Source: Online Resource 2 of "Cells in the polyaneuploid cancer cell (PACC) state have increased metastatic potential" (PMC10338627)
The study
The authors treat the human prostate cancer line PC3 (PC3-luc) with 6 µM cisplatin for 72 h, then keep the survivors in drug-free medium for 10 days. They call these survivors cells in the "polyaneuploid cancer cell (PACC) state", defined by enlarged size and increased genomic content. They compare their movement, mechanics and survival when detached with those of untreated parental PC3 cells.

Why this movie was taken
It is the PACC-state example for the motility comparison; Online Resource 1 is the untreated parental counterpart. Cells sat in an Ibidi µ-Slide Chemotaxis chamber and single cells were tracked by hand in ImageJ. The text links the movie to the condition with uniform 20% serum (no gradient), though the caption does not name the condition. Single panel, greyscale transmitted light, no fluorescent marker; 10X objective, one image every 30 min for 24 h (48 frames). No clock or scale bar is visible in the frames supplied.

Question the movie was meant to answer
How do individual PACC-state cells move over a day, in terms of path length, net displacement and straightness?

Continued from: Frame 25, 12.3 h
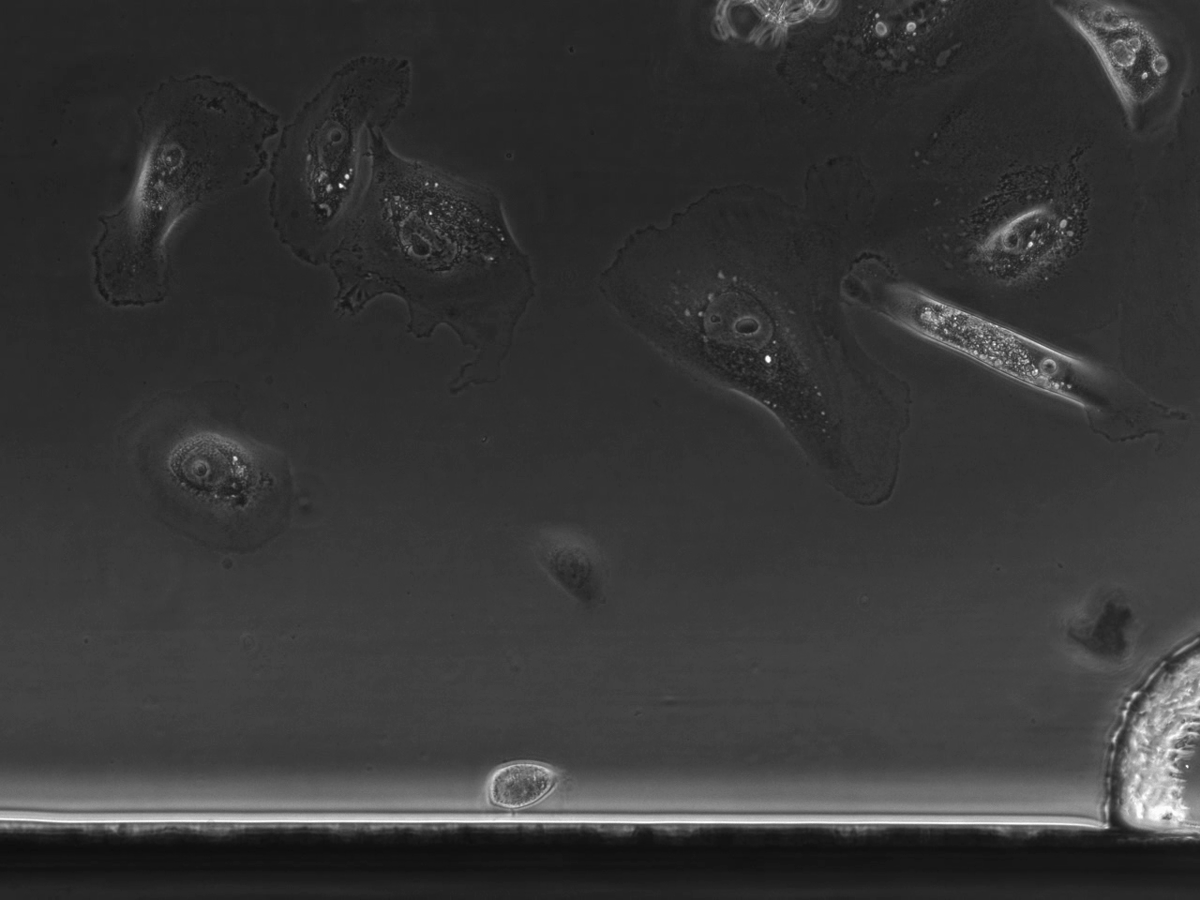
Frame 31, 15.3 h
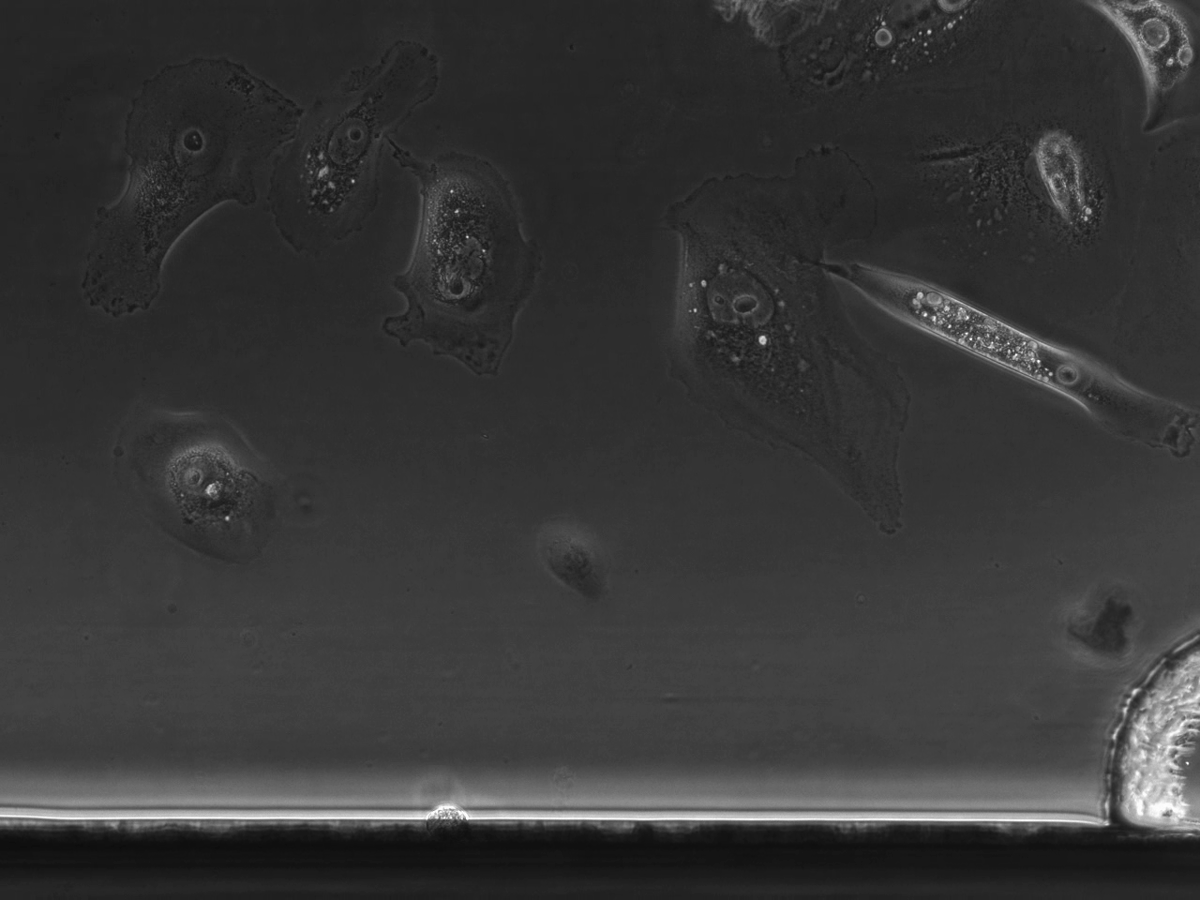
Several cells settle their internal tug-of-war, but mostly by letting go at one side rather than advancing. The bar-shaped, formerly clump-anchored cell shrinks its protrusion beside the enlarged cell to a pointed tail from about 13.3 h, while the opposite end spreads. One front does win, slowly, but the granular body hardly shifts because the tail still holds.

The fan-shaped cell peels from its partner around 13.3 h, leaving a thin strand. The parted side thickens into a concave rear by 14.3 to 14.8 h, and the nucleus moves away by about its own length, as expected if myosin II pulls against weakened contacts.

The enlarged cell relaxes its concave edge, then retracts its broad side lamella after 14.3 h. Its contractile side has probably rotated, with little nuclear gain. The corner cell's waist flattens.

The enlarged cell's neighbour rounds up its thick body at 12.8 to 13.3 h around a nucleolus-like ring, so this is probably its own nuclear region rather than a second cell, and then shifts it past trailing granules by nearly a nuclear width. The wall cell, no longer stationary, rounds up and slides back along and onto the wall between 12.8 and 13.8 h, where glare hides its shape.

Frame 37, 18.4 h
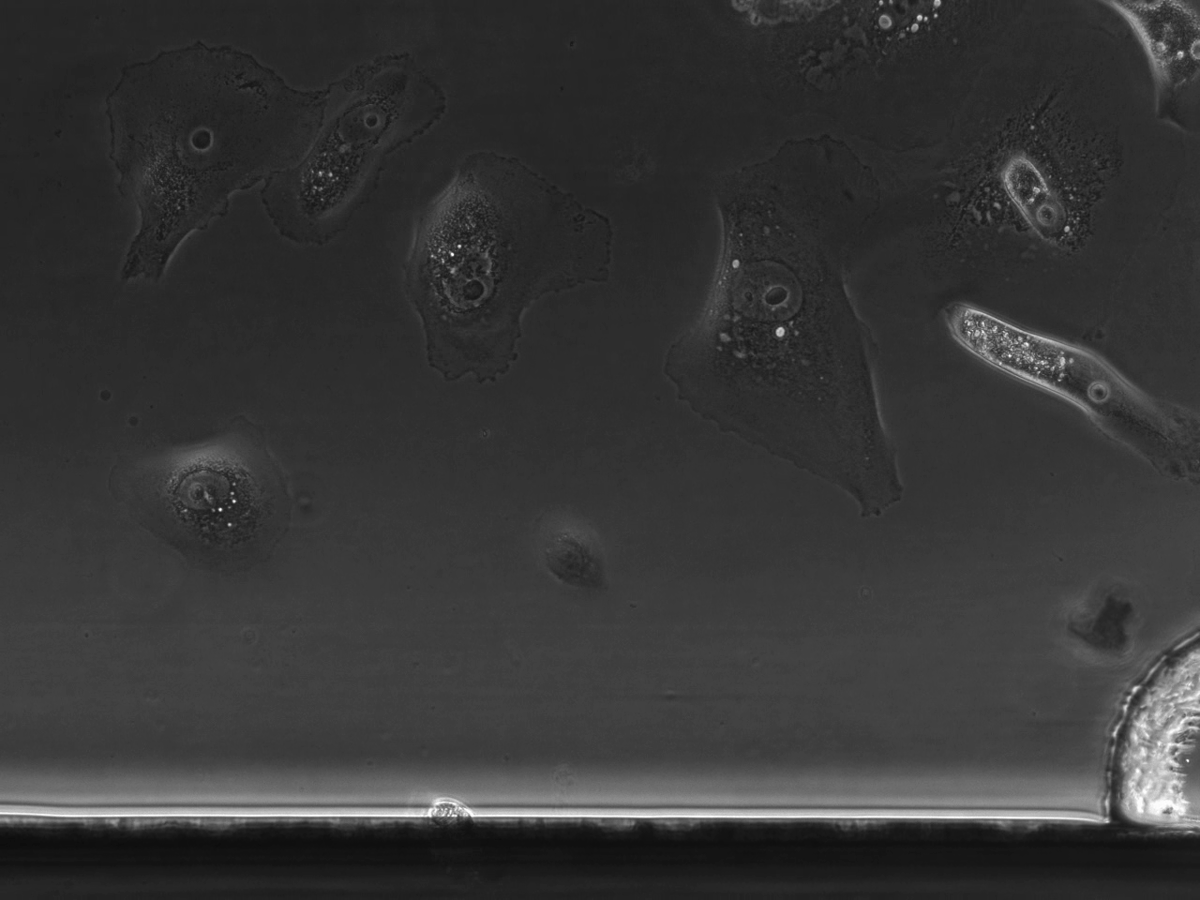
The formerly clump-anchored, bar-shaped cell finally resolves its tug-of-war. Its tail lets go of the enlarged cell's border between 15.8 and 16.3 h, and the pointed end draws up into a blunt, thick rear. Recoil is fast at first, then the rear creeps on. From 15.8 h the rear tip covers several times the distance the nucleus does, and the nucleus gains less than its likely width while the granules pack in behind it. Much of this is therefore shortening, probably by myosin II once adhesion fails.

The enlarged cell tightens the margin facing that departed cell into a thick edge, mainly from 17.4 h, and spreads on the opposite side. Its nucleus moves less than half its diameter.

The fan-shaped cell opens a new lamella toward the enlarged cell from 16.3 h and loses its partner strand by 18.4 h, but its nucleus hardly follows. The corner cell fills its concave edge and shortens its tail.

In the enlarged cell's neighbour, the thick body moves back among the granules and again shows a nucleolus-like ring, at its blunt end, which further weakens the overlap idea.

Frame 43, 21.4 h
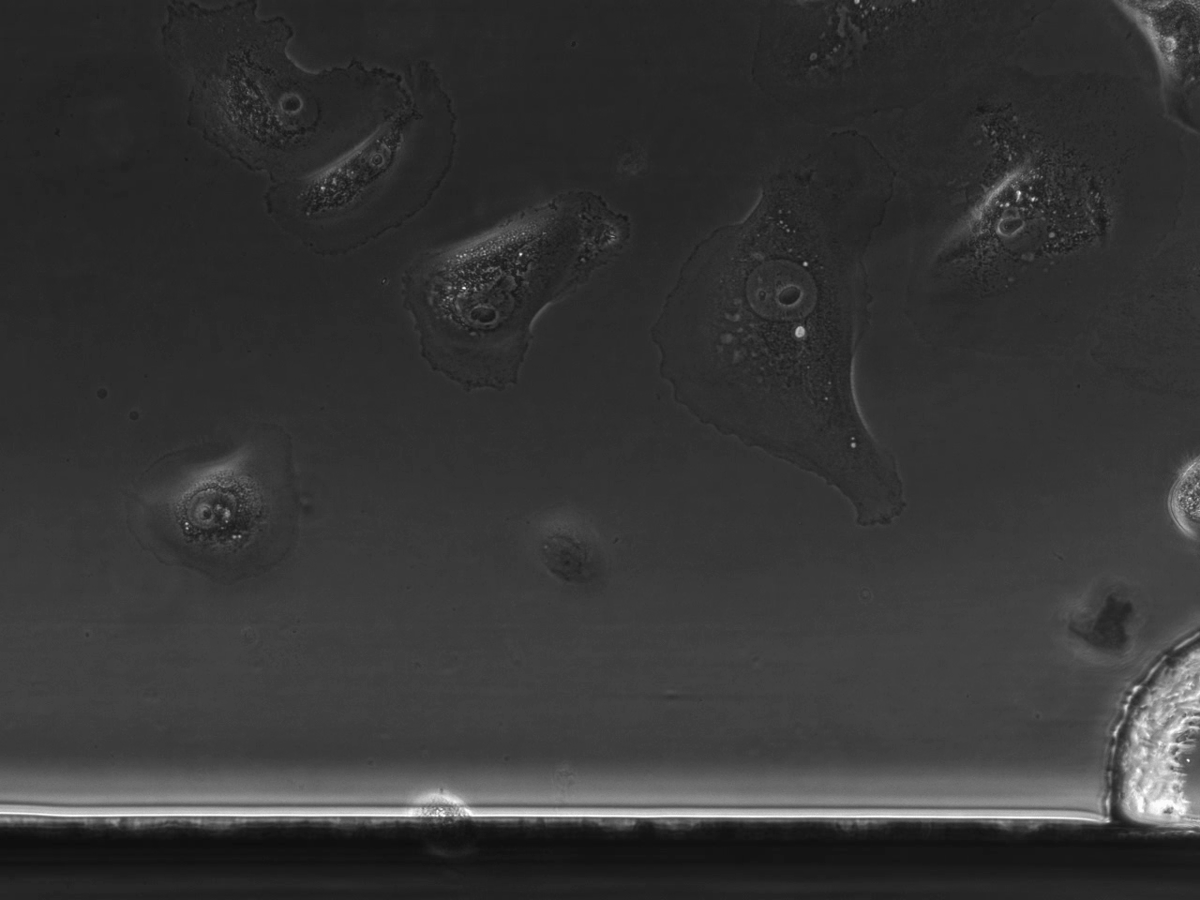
Rear release now produces the clearest translocation for hours. The formerly clump-anchored, bar-shaped cell recoils sharply by 18.9 h, then rounds up while its nucleus keeps a steady pace until the cell is crossing out of the field at 20.4 h. So its earlier shortening was a prelude to real travel, probably because no tail now opposes myosin II contraction. The visible rear slows at the field's border by 21.4 h.

The corner cell's tail snaps in by 18.9 h, and recoil thickens it into a concave, then straight rear. Its nucleus moves off quickly, then turns toward the partner after 19.9 h as that rear flattens and re-spreads and the opposite margin hollows: displacement along a bent path. The partner narrows against their border and spreads a lamella away, perhaps contact repulsion.

The fan-shaped cell's new lamella collapses by 19.4 h to a strand and granular knob, later refilled, so protrusion again fails to carry the nucleus. The enlarged cell stays pinned by its tail despite a deepening concave edge.

Its neighbour's thick body flattens, revealing one pale, rounded nucleus with a large, lobed nucleolus; this favours one cell over overlap.

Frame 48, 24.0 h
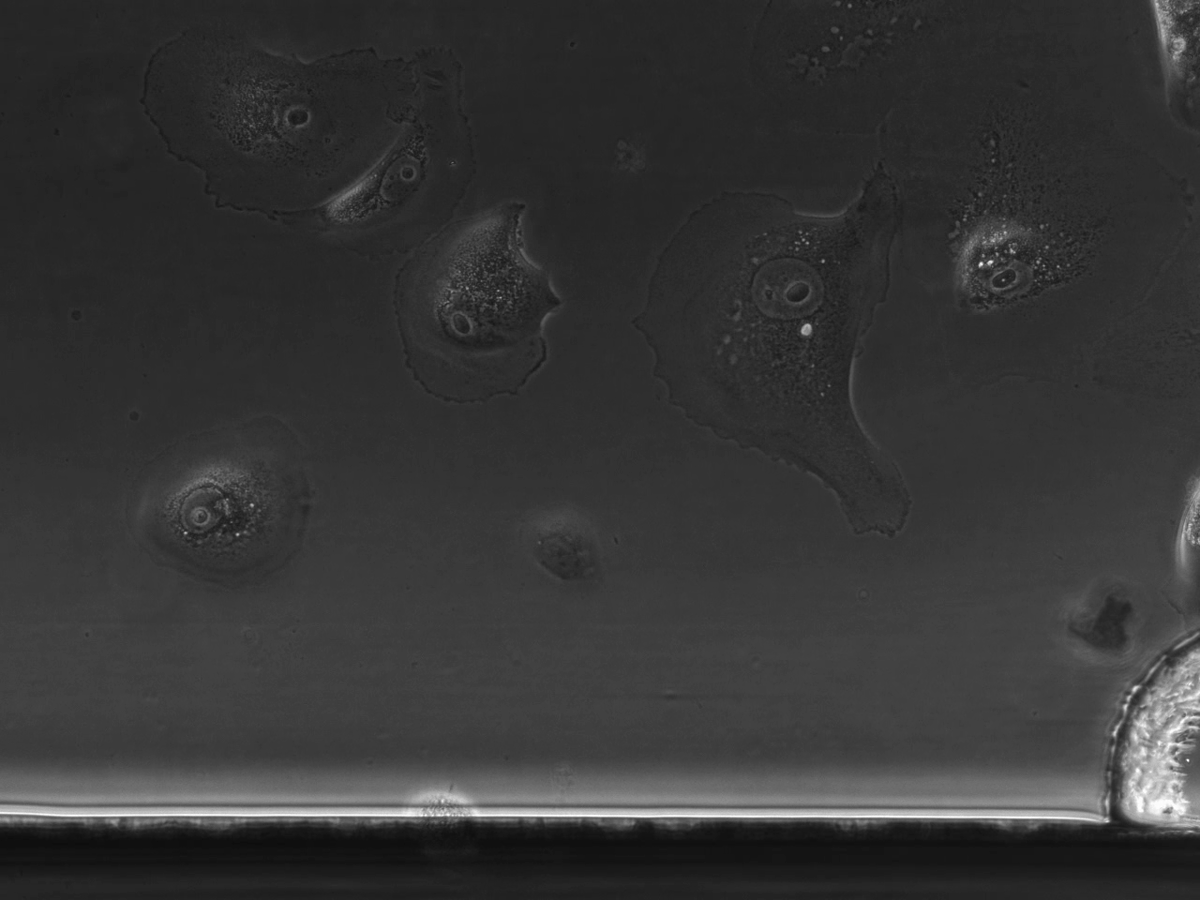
The day ends with most cells switching sides again rather than setting off. The fan-shaped cell gives up its arm toward the enlarged cell by 22.5 h, and that side becomes a scalloped rear drawn between two points, as expected of myosin II pulling against surviving adhesions. Its opposite lamella spreads, yet the nucleus gains only about half its length.

The enlarged cell withdraws its broad upper lamella by 23.0 h to a narrow arm, leaving a second tense, concave edge. Contraction on two sides and a tail that still holds leave its nucleus almost still. Its neighbour makes the clearest step: its nucleus travels steadily by about its own length until 23.0 h, with granules trailing, then slows and turns partly back as its side taper draws in.

The corner cell fills its notch by 23.0 h but barely advances. The formerly bar-shaped cell has not gone far beyond the field: part of it remains at the border to the end.

Over 24 h, most of these cells remodel constantly and step when a rear releases, so their paths bend and reverse; the small free cell and the upper-edge cell show that straighter travel also occurs. Comparison with parental cells needs the tracks.

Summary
These cisplatin-surviving PC3 cells crawl by actin-driven protrusion, adhesion and, probably, myosin II contraction, but in most of them the steps are poorly coupled. Lamellae form and collapse within an hour or two, and nuclei often speed up only once an opposing margin lets go. Until about 3 h most nuclei shift by no more than about one nuclear width. The corner cell then makes the largest single advance (3.1 to 5.6 h), is later held in a waist, and moves again after tail recoil at 18.9 h. The fan-shaped cell reverses polarity (3.6 to 7 h) and hauls its nucleus forward by 8.7 h. It stalls on a pinned tail and strand at about 10 h, then moves again after peeling from its partner near 13.3 h. The clump-anchored cell frees its tail in stages (6.1 to 8.2 h), becomes a bar stretched between two attachments by 11.7 h, releases again near 16 h and starts crossing out of the field at 20.4 h, where it slows with part still visible at 24.0 h. The enlarged cell rebuilds its margins all day around a nucleus that wanders and returns. Two cells are steadier: the small free cell moves away from the wall until about 11.2 h and then stops, and the upper-edge cell glides slowly behind one taut rear until it is cut off by the border.

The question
The movie answers this partly. PACC-state cells mostly move in intermittent, turning steps, and individuals differ widely. Taking the enlarged cell's nuclear diameter as a ruler and removing the chamber's own drift (about a third of that diameter over the day), net displacement from 0.0 to 24.0 h is about 4.5 diameters for the corner cell, 3.4 for the fan-shaped cell, 2 for the small free cell, 1.5 for the enlarged cell's neighbour, 1 for the cell with the initially straight rear, 0.7 for the fan-shaped cell's partner and 0.3 for the enlarged cell. The clump-anchored cell gains about 3.5 by 19.9 h along a bent path. Net over path, sampled only every few hours and so overestimated, is about 0.7 for the corner and fan-shaped cells, 0.5 for the clump-anchored cell to 19.9 h, 0.3 for the neighbour, 0.2 for the partner and 0.1 for the enlarged cell; the small free cell reaches about 0.8 on closer sampling. Straightness is therefore as variable as distance. True lengths need every-frame tracks and a scale. Few cells are visible and some exit. The parental counterpart shows small cells in crowded islands, so contact and density differ as well as state.

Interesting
First, the most spread cell displaces least, while the small compact cell travels far and a rounded cell at the chamber edge moves fastest (8.2 to 9.7 h). Excess adhesion might limit translocation, but the well-spread corner cell nets the most, so confidence is low. Correlate spread area with nuclear speed, image paxillin and myosin light chain, and partially inhibit focal adhesion kinase or ROCK.

Second, the enlarged cell's neighbour raises a thick bulge at one side of its nucleus (3.6 h), then at the other (7.1 h). This becomes a ridge (8.7 to 10.2 h), a rounded body enclosing a nucleolus-like ring (12.8 h), an elongated body (15.3 h), and finally flattens to show one round nucleus with a large, lobed nucleolus (20.4 h). A contracting perinuclear region that squeezes a deformable nucleus now seems likelier than a second cell, with moderate confidence. Confocal imaging with DNA, lamin and membrane markers would decide.

Third, I saw no completed division among the followed cells, whereas the parental movie, at similar magnification, shows cells rounding and splitting into pairs. This fits cell-cycle arrest, which has been proposed for this state [PMC7896294]; confidence is moderate for the contrast and low for the cause. The wall cell rounds by 13.8 h, but glare at the wall then hides it and its outline changes again by 17.9 h, so mitotic arrest, death or detachment cannot be read from it. FUCCI, phospho-histone H3 and caspase reporters over several days would test this.

